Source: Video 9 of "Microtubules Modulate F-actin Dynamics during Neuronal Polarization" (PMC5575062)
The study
The authors culture embryonic rat hippocampal neurons, film filamentous actin (F-actin) and microtubules while the cells are young and still extending several neurites, and test whether the two systems influence each other. One candidate link is Drebrin, which binds F-actin and also EB3, a protein at growing microtubule ends.

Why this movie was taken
It is part of a test of EB3's role using truncated versions. Three stage 2 neurons (several neurites, no axon yet) are shown side by side: left, control (mCherry-EB3); middle, EB3M, which can bind Drebrin but not microtubules; right, EB3DeltaC, which can bind microtubules but not Drebrin. All express Lifeact-GFP, an F-actin marker, the only signal named in the panel labels. It appears in inverted grey, so darker means more signal. Epi-fluorescence, 60x objective, about 24 h after plating, one frame every 2 s for 5 min (151 frames). No clock or scale bar is visible in the frames checked.

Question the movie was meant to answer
How do F-actin movement and the form of the neurites and their tips compare among the three conditions?

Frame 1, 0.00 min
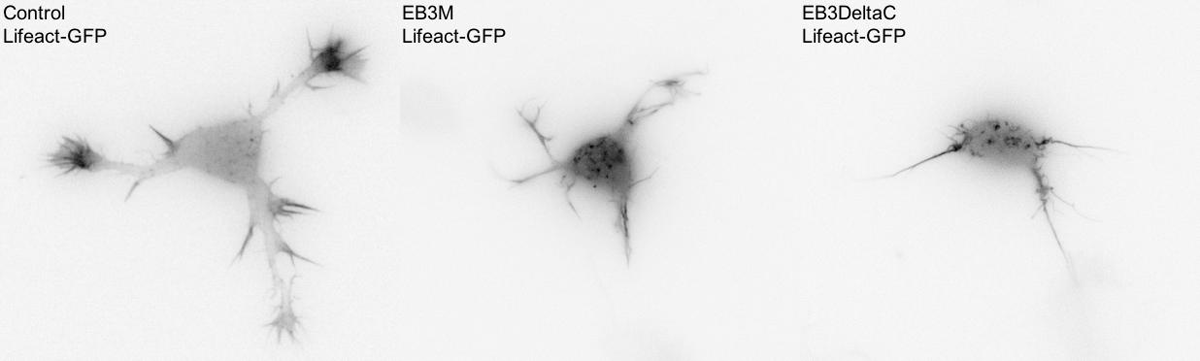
A stage 2 hippocampal neuron extends several equivalent neurites, each steered by a growth cone where actin filaments assemble at the leading edge, bundle into filopodia and, as known from other work, flow rearward as myosin pulls and the filaments disassemble. Microtubules fill the neurite shaft and probe this actin zone; Drebrin on F-actin can bind EB3 on growing microtubule ends, potentially coupling the two. Each truncated EB3 keeps only one side of that link: EB3M can occupy Drebrin without reaching microtubules, while EB3DeltaC can sit on microtubules without engaging Drebrin. Both probably compete with endogenous EB3.

At the start, the control neuron concentrates F-actin at its neurite tips: two carry fanned growth cones, with Lifeact-rich filopodial bundles converging on a dense base, whereas the shafts are pale apart from side filopodia. The third neurite has a smaller, weaker cone and several lateral spikes. The EB3M neuron has short, thin, partly branched processes without broad fans, and the EB3DeltaC neuron has tapering, needle-like ones; both hold bright Lifeact puncta in the soma, possibly actin clusters or reporter aggregates. These forms predate filming, come from one cell each, and say nothing yet about actin movement.

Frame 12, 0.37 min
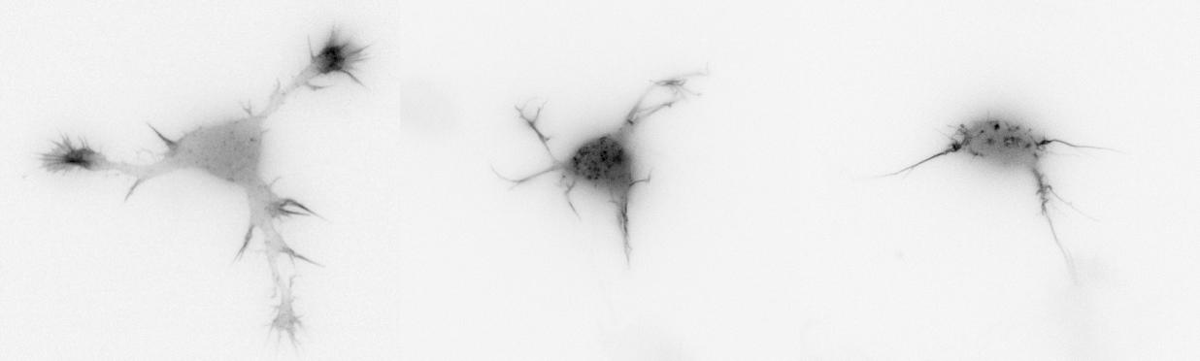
The control neuron's growth cones are remodelling their F-actin within seconds while its neurites barely change length; the cone on the side neurite only edges forward, by less than a tenth of the soma's width. In that cone, filopodia on one flank shift back toward the wrist and shorten, those on the other flank fold in or are lost, and the forward-pointing bundles persist. The Lifeact-rich base consequently changes from a broad wedge to a narrower band along the neurite axis. Rearward actin flow, with myosin gathering bundles at the base, would probably do this, but filopodia pivoting sideways or partly leaving focus could look similar. The opposite cone also rearranges its filopodia around a stable dense core: a pale sheet on its front resolves into separate bundles.

The EB3M neuron's thin processes mostly flex, one small side process bending sharply. The EB3DeltaC neuron keeps its needle-like neurites nearly unchanged and only rearranges short spikes along one of them. So far, the clearest remodelling is in control cones, though 22 s is too short to conclude that actin movement is impaired in the other two.

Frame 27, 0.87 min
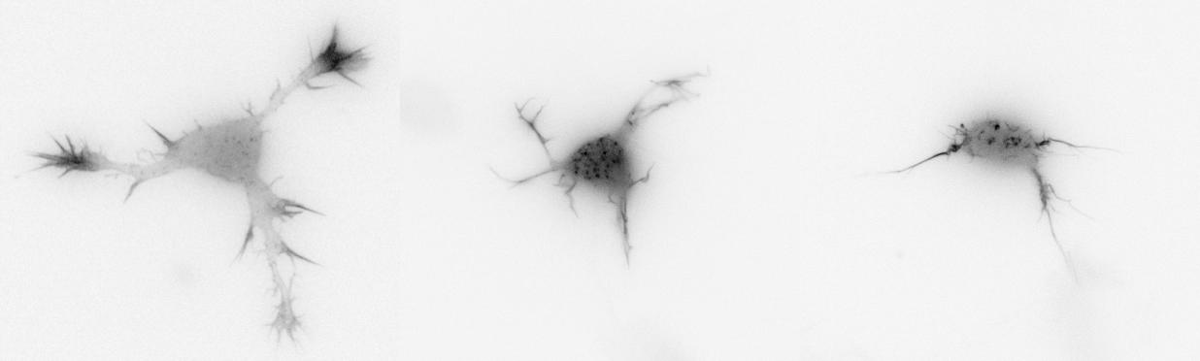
The control neuron keeps reorganising actin within its growth cones, while its neurites nearly hold their length. In the cone opposite the side neurite's, the compact Lifeact-rich core becomes angular over about 30 s and runs into a thickened filopodium on one side, with a paler fan between the forward bundles. Filopodial roots are probably being drawn together and merged by rearward flow, myosin pulling or crosslinking, though tilting out of focus could contribute. The core I called stable therefore stays in place but changes shape. In the cone on the side neurite, the dense base thins as filopodia lengthen and splay outward, consistent with assembly at their tips outpacing retrograde flow. The lateral pair on the third neurite shortens and draws closer together.

The EB3M processes move little, mainly by bending fine side branches. The EB3DeltaC neuron rearranges side spikes on one neurite and bends a longer side process there into a hairpin, so its actin is not frozen. The contrast with control persists, but still rests on one cell each.

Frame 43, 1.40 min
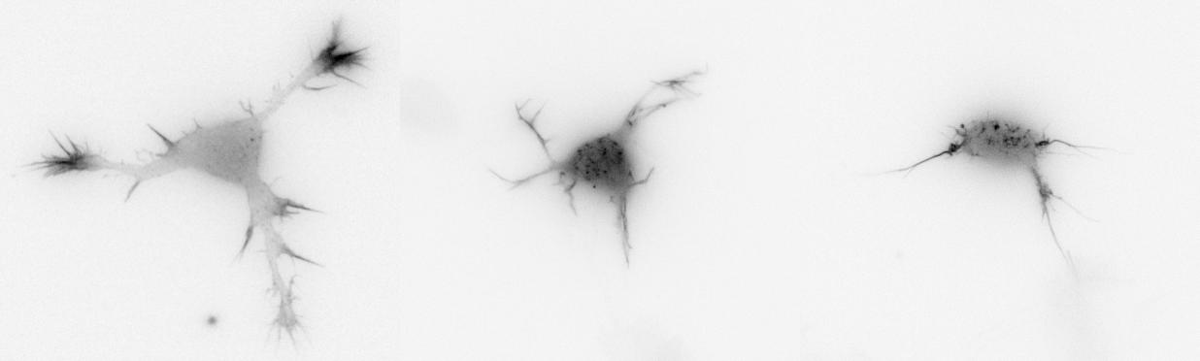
The control neuron bends a filopodium in one growth cone and straightens it again within seconds, so an actin bundle there can buckle without being lost. In the cone whose filopodia had just splayed, one flank filopodium hooks over by about 1.1 min. By about 1.25 min it again points straight outward at close to its former length, while a paler flap of Lifeact signal remains briefly at its root. By 1.40 min two straight flank filopodia remain, a thin sheet fills the other flank, and the dense base is drawn along the neurite axis and has edged forward. Buckling under rearward pull followed by release or regrowth would probably do this; in other growth cones, filopodia bend mainly where a cofilin-rich base meets the stiffer, fascin-linked tip (PMC9068697). Brief tilting out of focus could contribute. The opposite cone meanwhile packs its forward bundles into a dense wedge, and its side prong starts to spread into a pale sheet. The third neurite's weaker cone spreads longer, thin filopodia.

The EB3M processes remain almost still. In the EB3DeltaC neuron, the bent side process straightens near a tightening, spiky segment, so bending and recovery are not unique to control, though they are smaller in scale here. Its thin distal end becomes less distinct, through either slight retraction or defocus.

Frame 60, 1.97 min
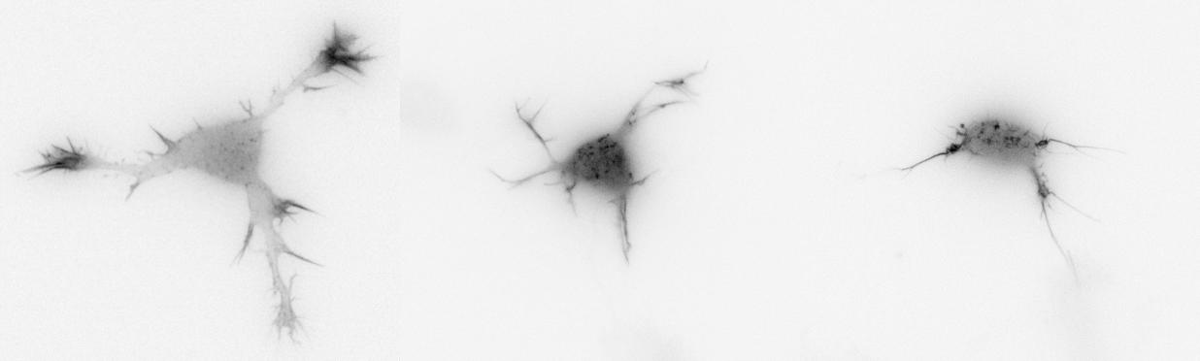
The control neuron spreads and then withdraws a thin actin sheet on one growth cone while converting its bundled actin into a broader radial array. In the cone opposite the one that hooked its filopodium, the side prong widens into a pale, veil-like sheet until about 1.7 min, while Lifeact signal stays concentrated in a thick forward wedge. Over the next 15 to 18 s the sheet shrinks back toward the core, leaving a straight spike at its edge, as the wedge breaks into several thinner bundles and the core becomes star-shaped. Branched actin assembly probably drove the sheet out, and its return suggests that rearward flow or disassembly then outpaced assembly; bundles separating as crosslinking relaxes would explain the star, though tilting through focus could contribute to both. The curved filopodium near this cone's wrist, bent since the start, stays bent, so curvature need not lead to quick disassembly. In the other cone, the dense base keeps edging forward. The third neurite's cone draws its spread filopodia in.

The EB3M processes barely change. The EB3DeltaC neuron draws the spiky segment of one neurite into a more compact, Lifeact-rich knot, while the distal end of that neurite is still present, favouring defocus over the slight retraction I considered earlier. Neither builds a comparable fan.

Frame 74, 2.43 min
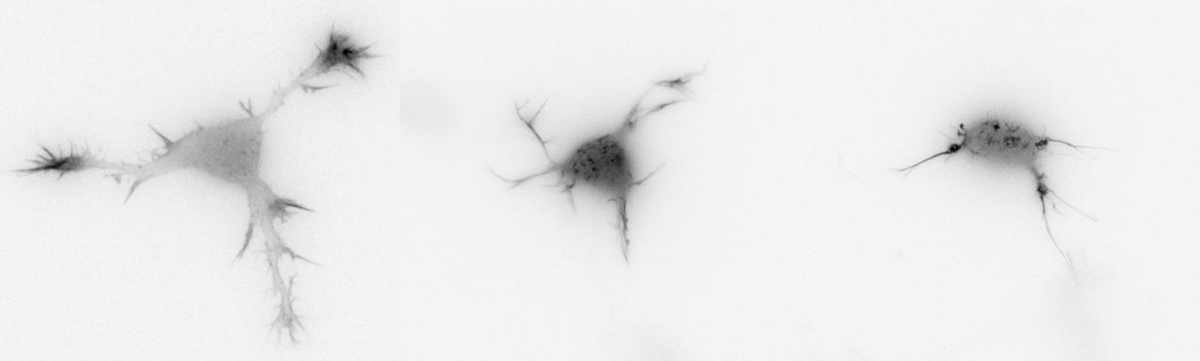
The control neuron is rebuilding and advancing the growth cone that had earlier hooked a filopodium, which suggests that gathering and regrowth alternate within one cone. At 1.97 min, bundles on one flank lie swept back along a dense core. They break up over about 10 s, and by 2.20 min straight filopodia radiate from that flank, with a short one on the opposite side. The forward filopodium lengthens gradually, and the densest Lifeact signal moves forward by about 15% of the soma's width as the core's rear pales. Tip assembly is probably now exceeding rearward flow, with older actin disassembling at the base; refocusing could exaggerate the straightening.

On the same neurite's shaft, a small triangular protrusion appears near the soma between 2.27 and 2.37 min, beside faint puncta. In sensory axons, transient actin patches precede filopodia, although only some patches produce one (PMC8899016). The opposite cone stays star-shaped, its signal collecting into two dense foci.

The EB3M neuron stays nearly still. The EB3DeltaC neuron concentrates more Lifeact signal in the knot on its spiked neurite, whose peak rises by about a fifth, so actin is probably gathering there, though focus could add; neither neuron shows comparable regrowth.

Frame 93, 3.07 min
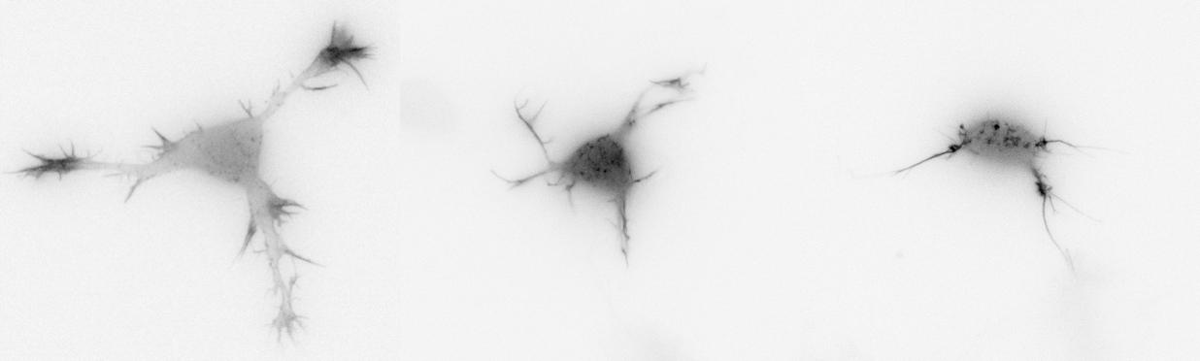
The control neuron is gathering actin in one part of a growth cone while extending it in another. In the star-shaped cone, two Lifeact-rich foci join into one dense core by about 2.63 min. The forward bundles then draw together into a thick band, while from about 2.87 min a paler, veil-like sheet widens on one flank. Crosslinking or myosin pull probably gathers the bundles as branched actin assembly drives the sheet, though tilting into focus could add to both. One flank filopodium stays long and separate, and the bent one near the wrist persists.

The triangular shaft protrusion near the soma is gone by about 2.6 min, after only some 20 s; a Lifeact-rich filament lying along the shaft at the same site replaces it, then pales. Broad shaft actin can therefore resolve quickly into a filopodium rather than a branch. The lateral protrusion on the third neurite loses its dominant bundle, which shortens and pales to leave several finer prongs. The cone on the side neurite creeps forward as a whole.

The EB3M processes barely move. The EB3DeltaC neuron packs its knot more densely, and the thin neurite beyond it bows, probably under tension or compression from that contraction.

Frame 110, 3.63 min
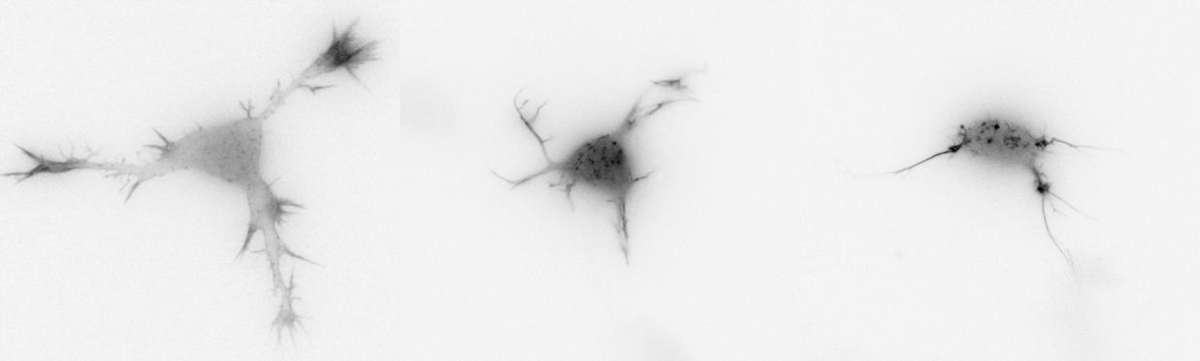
The control neuron is pruning one growth cone as it advances, while the cone on another neurite fans out again, so each tip runs its own actin cycle. In the cone that had regrown its flank filopodia, several short side filopodia disappear by about 3.33 min, and those nearer the wrist become pale, thin and curved. The surviving actin gathers into forward bundles that form a Lifeact-rich fork by 3.63 min, as the broad core narrows and its rear pales. Side bundles are probably disassembling or merging by sideways zippering, with older actin lost at the base; defocus could exaggerate the paling. The densest actin shifts forward by up to a fifth of the soma's width and the forward filopodia reach the edge of the view, so pruning here accompanies growth.

The opposite cone opens its thick forward band into radial bundles around a compact core, and its long flank filopodium straightens and pales but persists. Along the shaft near the soma, a row of fine spikes forms beside a longer protrusion.

The EB3M neuron lengthens and curls a fine filament at one branch tip, and its somatic puncta keep rearranging, but its main processes hold their form. The EB3DeltaC neuron rounds its spiky segment into a dense node. Neither shows comparable cone remodelling.

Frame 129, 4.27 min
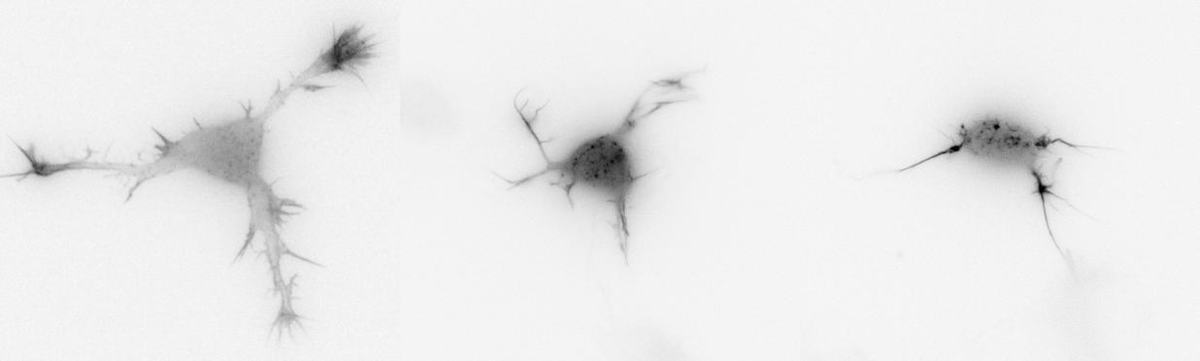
The control neuron is compacting actin at the front of one growth cone while another rearranges its fan. In the cone that had formed a fork, the elongated Lifeact-rich base shortens by about 4.07 min into a small knot near the tip, with filopodia radiating from it. The wrist behind it pales and becomes shaft, while the knot itself edges only slightly forward. Older actin is probably disassembling at the rear as myosin or crosslinking gathers the rest. The opposite cone condenses its core, then spreads Lifeact signal forward by 4.27 min into a blunter, ribbed fan, suggesting renewed leading-edge assembly; a flank filopodium bends. The third neurite's cone gathers a denser base, and its lateral protrusion loses signal but keeps its prongs.

The EB3DeltaC neuron now sends a thick process out of its actin-rich node, which lengthens from about 3.8 min to roughly a third of the soma's width or more and then pales, probably leaving focus. The node meanwhile becomes star-shaped, with short spikes, and the adjoining shaft darkens and straightens. Local actin assembly is therefore probably still possible there, though no broad cone forms. In the EB3M neuron a fine branch-tip filament curls and a side spike begins to emerge on one neurite.

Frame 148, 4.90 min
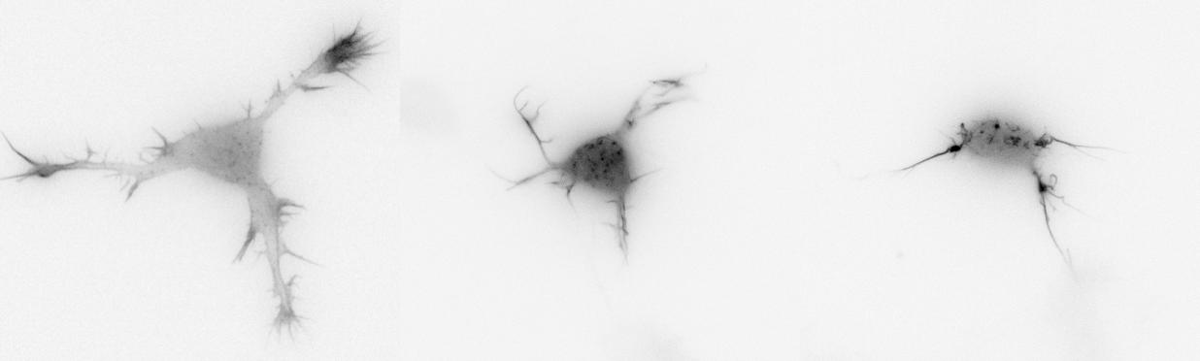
The control neuron is consolidating actin bundles in the growth cone that had compacted into a knot. A stubby side protrusion beside one of its forward filopodia vanishes by 4.37 min as that filopodium's root thickens, so the two probably zippered together, though disassembly or defocus of the stub could contribute. Over the next 30 s the surviving filopodium becomes thinner and longer, then bends by 4.90 min, while the Lifeact-rich knot draws out along the neurite axis again. Tip assembly probably continues as actin regathers at the base. The opposite cone rearranges its ribs around a dense core, and neither neurite clearly advances in this interval.

The EB3DeltaC neuron's star-shaped node loses most of its straight spikes. The long process that had reached out from it is no longer continuous to view, and by 4.70 min a fine process at the same place is curled into a loop; a second side process kinks. Spikes there can evidently bend and turn over, on a smaller scale than in control cones. The EB3M neuron keeps its main processes and only moves fine side spikes. Single cells cannot establish why.

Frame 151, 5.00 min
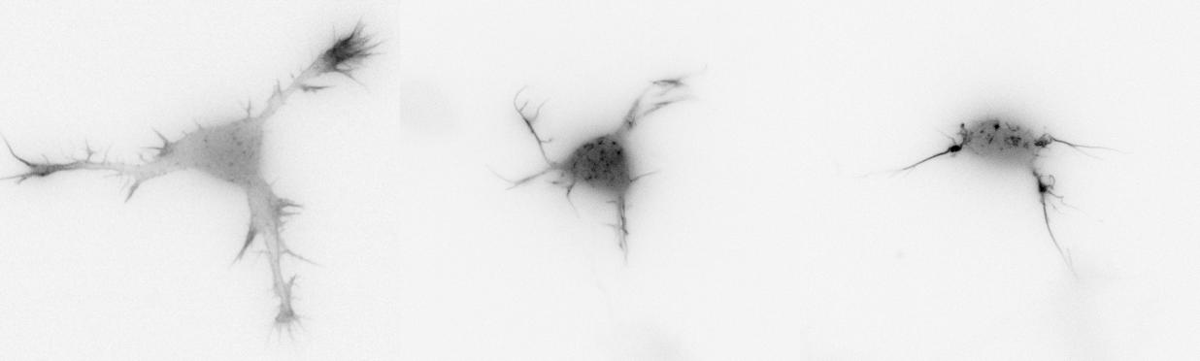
The control neuron is still reshaping actin bundles as the movie ends. In the cone whose filopodium had bent, that filopodium kinks more sharply, a short prong already present under the other forward bundle becomes thicker and more distinct, and the Lifeact-rich base spreads slightly back along the neurite axis. Continued pull at the base with new assembly in the prong would probably do this, though refocusing could also sharpen the prong. The third neurite's small cone spreads its dense base toward one flank, and no neurite clearly advances in these 6 s.

The EB3M and EB3DeltaC neurons show no clear change in these 6 s. Over the whole movie, control cones repeatedly fan and regather actin and one of them advances; the EB3DeltaC neuron gathers actin into one node and turns over local spikes, and the EB3M neuron bends and extends only fine branches. This would fit EB3–Drebrin coupling supporting cone dynamics, but cell health, expression level or adhesion could also explain it.

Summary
Growth cones assemble actin at their leading edge and in filopodia, and rearward flow and disassembly recycle it. EB3–Drebrin binding may couple this cycle to microtubules. The control neuron repeatedly fans, folds and regathers Lifeact-rich bundles. One cone hooks a filopodium that straightens again by about 1.25 min, regrows radiating filopodia by 2.43 min, forms a fork by 3.63 min and a knot by 4.27 min, then draws the knot out along the neurite axis by 5.00 min. Its dense core advances by roughly half a soma width or more between 0.00 and 4.27 min, then stops. The opposite cone cycles separately: it spreads and withdraws a thin sheet (1.4–1.97 min), becomes star-shaped and ends as a blunt, ribbed fan, advancing only slightly.

The EB3M neuron bends thin processes, curls one branch-tip filament and grows a few fine side spikes. The EB3DeltaC neuron gathers Lifeact signal into one node, mostly between 1.4 and 3.6 min, which extends a process by 4.0 min and becomes star-shaped; a loop lies at the same site from 4.70 min.

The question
The movie answers partly. Form differs clearly from 0.00 min onward: control has fanned, actin-rich cones, EB3M has thin, branched processes without broad fans, and EB3DeltaC has tapering neurites with spiky nodes. Control F-actin is the most mobile: Lifeact patterns outside the soma, compared 30 s apart and corrected for drift, correlate at about 0.73 in control, 0.89 in EB3M and 0.91 in EB3DeltaC. The two truncations are therefore similarly still overall, despite the conspicuous node in EB3DeltaC. Along the axes of both control cones, Lifeact-rich features repeatedly slide back toward the base, even while one cone advances, which fits retrograde flow; neither truncation neuron shows such streaks clearly. Oblique bundles drifting sideways could produce part of this, so a flow speed cannot be given. Other control neurons of the study, expressing EB3-mCherry, also carry fanned cones, and a drebrin-depleted neuron has thin, spiky processes without broad fans. This would fit a need for both sides of the link, but one cell per condition, unknown expression, cell health and defocus prevent a causal conclusion.

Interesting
1. The advancing control cone leaves fine spikes along newly formed shaft (compare 0.00 and 4.27 min) while its own actin-rich area shrinks by about a third. Actin may be cleared from the rear as microtubules consolidate the shaft, while some filopodia persist. Advance is measured; microtubule entry is a guess. Film Lifeact with a microtubule label, then perturb microtubule dynamics.

2. Both truncation-expressing neurons show stronger somatic Lifeact puncta than control. Relative to the surrounding soma the excess is clear in EB3DeltaC but small in EB3M, whose soma is brighter overall and whose puncta keep rearranging. Actin could be held in the soma, or these could be vesicles, reporter aggregates or signs of stress; display scaling may also differ between cells. Compare phalloidin, endosomal and viability markers across many expression-matched neurons.

3. The EB3DeltaC node condenses, extends a process and turns over spikes behind a thin distal neurite, loosely resembling a growth cone stranded on the shaft. It may mark a stalled cone or an emerging branch. The gathering of signal is fairly certain, though focus could contribute; its identity is speculative. Follow it for hours with microtubule and Drebrin labels.

